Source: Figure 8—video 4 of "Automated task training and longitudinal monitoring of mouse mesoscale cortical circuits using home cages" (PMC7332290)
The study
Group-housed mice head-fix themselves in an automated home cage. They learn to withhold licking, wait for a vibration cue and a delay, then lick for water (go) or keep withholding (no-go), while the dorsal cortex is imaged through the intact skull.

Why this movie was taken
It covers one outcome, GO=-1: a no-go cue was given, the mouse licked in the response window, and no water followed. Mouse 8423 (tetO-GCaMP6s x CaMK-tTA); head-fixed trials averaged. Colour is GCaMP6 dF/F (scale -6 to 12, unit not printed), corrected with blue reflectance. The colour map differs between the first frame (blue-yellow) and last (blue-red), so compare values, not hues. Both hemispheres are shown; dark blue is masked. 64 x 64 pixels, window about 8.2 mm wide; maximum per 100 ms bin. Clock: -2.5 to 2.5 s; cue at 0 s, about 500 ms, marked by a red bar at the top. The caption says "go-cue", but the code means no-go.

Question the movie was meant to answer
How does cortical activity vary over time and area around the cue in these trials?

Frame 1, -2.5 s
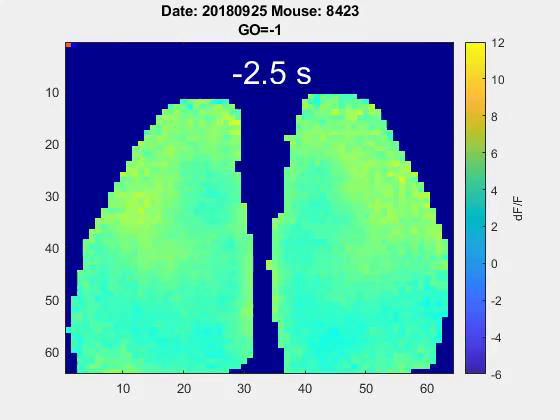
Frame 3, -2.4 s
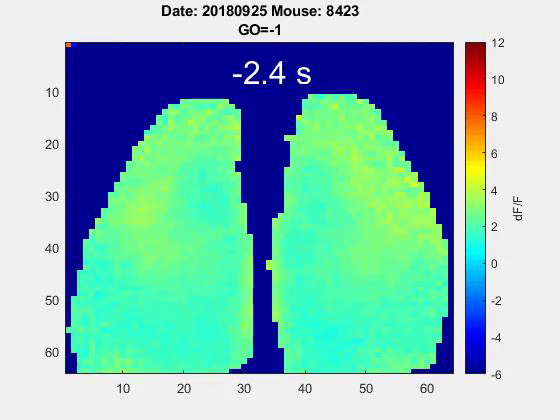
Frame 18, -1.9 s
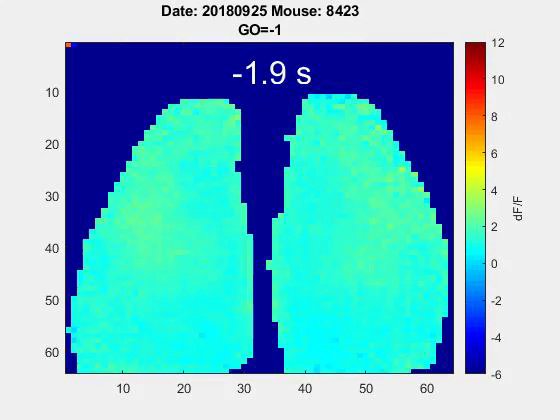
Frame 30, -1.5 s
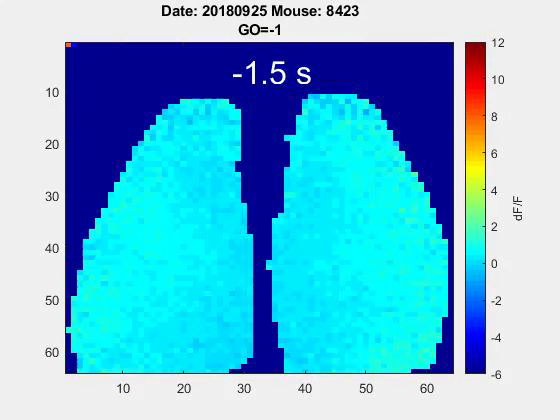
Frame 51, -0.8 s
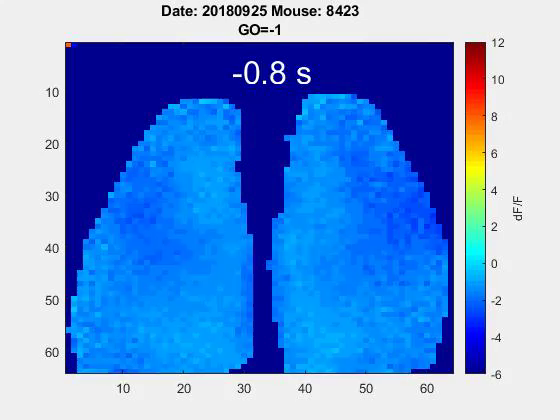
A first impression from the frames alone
The cortical map flattens at the dF/F zero crossing and then inverts, as if one shared signal were scaled by a fixed gain map. Seen: the start map (lateral somatosensory above medial motor) fades to near uniformity at about -1.5 to -1.2 s, just as the whole cortex crosses zero. It reappears inverted: the somatosensory patches become the trough and medial motor cortex a relative island. By 2.1-2.5 s the original sign is back. Known: a pixel series of the form weight(x) times s(t) crosses zero everywhere at once and inverts its contrast there. Inference: much of the 'trough' may be the low side of one movement- or arousal-linked component, not a separate quieting of somatosensory cortex. If F0 is a whole-window mean or a filtered baseline, pixels with the largest late peak are also pushed lowest before it. The notes treat trough and peak as linked biology and do not test this arithmetic link. The fit is incomplete: frontal cortex is high at the start but lowest at the end, and the second zero crossing (1.3-1.6 s) is not flat. At least one further component is needed.

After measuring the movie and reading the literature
Flipped cortical map comes from the chosen baseline
The brain map seems to turn inside out before the cue because, as the pixel values imply, every pixel was zeroed to its own average over the 2.5 s before the cue, so areas that quiet down most must start highest and end lowest.

First, the limits. The movies hold averaged dF/F from one mouse, so raw fluorescence, an independent F0 and single trials could not be tested.

During the two and a half seconds before the cue, the mouse stops licking and its cortex quiets. In the movie this looks stranger: the somatosensory patches begin brightest, the map goes nearly blank at -1.4 s, and the same patches return as the darkest places. The pixels confirm it. Spatial spread drops from 0.50 to 0.11 and recovers to 0.41, and start and trough maps are near mirror images (r = -0.97). It happens in 4 of 4 movies.

The sign flip is arithmetic. Averaged over -2.5 to -0.1 s, every pixel has the same value, with a spread of only 0.015, in 4 of 4 movies. Of all windows scanned, exactly this one is the most uniform, and its spread is smaller than independent noise allows. I found no stated F0 window in the paper, but these numbers imply that each pixel was zeroed to its own pre-cue mean. A place that quiets strongly must then be drawn above zero first and below zero later. With a quiet reference, the start pattern simply fades.

The first reader suspected such a link but blamed a whole-window baseline pushed by the late peak. That is wrong: correct rejections lack the large peak, yet have the deepest trough and the same fall map (r = 0.98).

The reader's shared signal with a fixed regional gain holds well before the cue: a gain map from the other three movies predicts 81-89% of contrast in 4 of 4. It is not strict. Early and late falls correlate weakly in two movies, the blank frame keeps a small residual, and after the cue the fit weakens (14-50%). In false alarms it fails altogether late, so the late somatosensory peak is a different pattern.

What remains seen is that somatosensory and anterolateral cortex quiet more than medial motor and posterior medial cortex. The cause is untested. I infer movement-linked activity ending, because licking and face movement fall together with it and the map resembles the paper's movement-correlation maps. The paper already reports this quiescence and its movement link.

The same mouse a month earlier looks alike. Two other mice do not clearly match: in 0252 the decline runs past the cue, and in both mice correct rejections bottom out near 1-1.5 s. I therefore claim the gain map for mouse 8423 only.

The practical lesson: in these movies, the sign and regional rank of pre-cue dF/F should not be read as suppression.

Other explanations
1. Whole-window F0, with the late peak pushing pixels down (first reader): about 0.01. Full-window per-pixel mean varies (SD 0.13-0.24) in 4 of 4 movies. Correct rejections have no large late peak but the deepest trough (somatosensory -2.7) and the same fall map (r 0.98).

2. A rank-one signal whose trace merely happens to average zero before the cue: about 0.03. Four different traces would all have to do so in the same 25 bins. Residual SD is below the independent-noise expectation and its slope on the gain map is at most 0.01 in size.

3. Separate active suppression of somatosensory cortex: about 0.1. The reference cannot separate 'suppressed' from 'elevated at the start'. Against it, one gain map fits early and late fall in the main movie (slopes -1.34, -1.60; intercepts 0.14, -0.14). For it, early-fall fits are weak in videos 1 and 2 (r2 0.06, 0.18), and in mouse 0252 the somatosensory spots look darkest only after the cue.

4. Forced anticorrelation with no shared component: mean subtraction of random slow maps gives mean r -0.29 to -0.77 (most extreme -0.94) against -0.96 to -0.98. Much of r is forced, so the r is not my evidence; cross-outcome agreement is.

5. Residual haemodynamics, or background/dark offset shaping the gain map: not excluded without raw F. The plotted blue reflectance is small in mouse 8423.

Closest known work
Nearest: PMC7332290 (source, opened): same data; reports the quiescence and its movement link. Left as new: only the unstated baseline window, recovered from pixels, and the consequence that the flip is forced. This is a reading caution, not biology.

PMC8324299 (opened, passages): widespread movement-related activity; pre-stimulus baseline removed; states widefield dF/F 'has no meaningful baseline'. Same principle; different task, no map inversion in the passages read.

PMC8285666 (opened, passages): delayed licking; subtracts a 50-ms window before the visual cue; delay activity largely correlates with movement; orofacial suppression after the whisker stimulus, backed by electrophysiology. Differs: stimulus-triggered, not a pre-cue fall.

PMC7758730 (opened, passages): global cortical state in enforced quiescence; concerns 3-6 Hz power.

PMC9671502 (opened, passages): same laboratory's method; body movements decrease before lever pulls; no baseline-driven inversion in the passages read.

PMC4909937 (opened, passages): predecessor pipeline; passages did not give the F0 window.

PMC6510533 (abstract only): ongoing bilateral activity dominates response variability. PMC12115947 (abstract only): EEG P300 baseline choice.

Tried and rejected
- Whole-window F0 pushing late-peak pixels down: rejected.
- The 4.6 first-bin value: wrong-colour-bar decoding error, corrected.
- Start-trough correlation as proof of rank one: rejected, as mean subtraction forces much of it (null); difference maps and leave-movie-out gain used instead.
- Strict proportionality of all falls: only partial. Early against late fall r is 0.58 main, 0.09 and 0.25 in videos 1 and 2 (small early fall), 0.84 in video 3. Late-fall fits (-1.1 to -0.5 s) are r2 0.70-0.75 but 0.29 in video 3.
- A perfectly flat crossing map: not so. Residual maps at the flat frame correlate 0.08-0.78 between movies, so a small repeatable second component or decoding pattern remains.
- Matched-mean control windows: none for video 2; in the others the near ties are sub-windows nested in the pre-cue period.
- Generality to other mice: looked for in figures only; mixed.
- Raw F, single trials, mean binning: not possible from the movies.

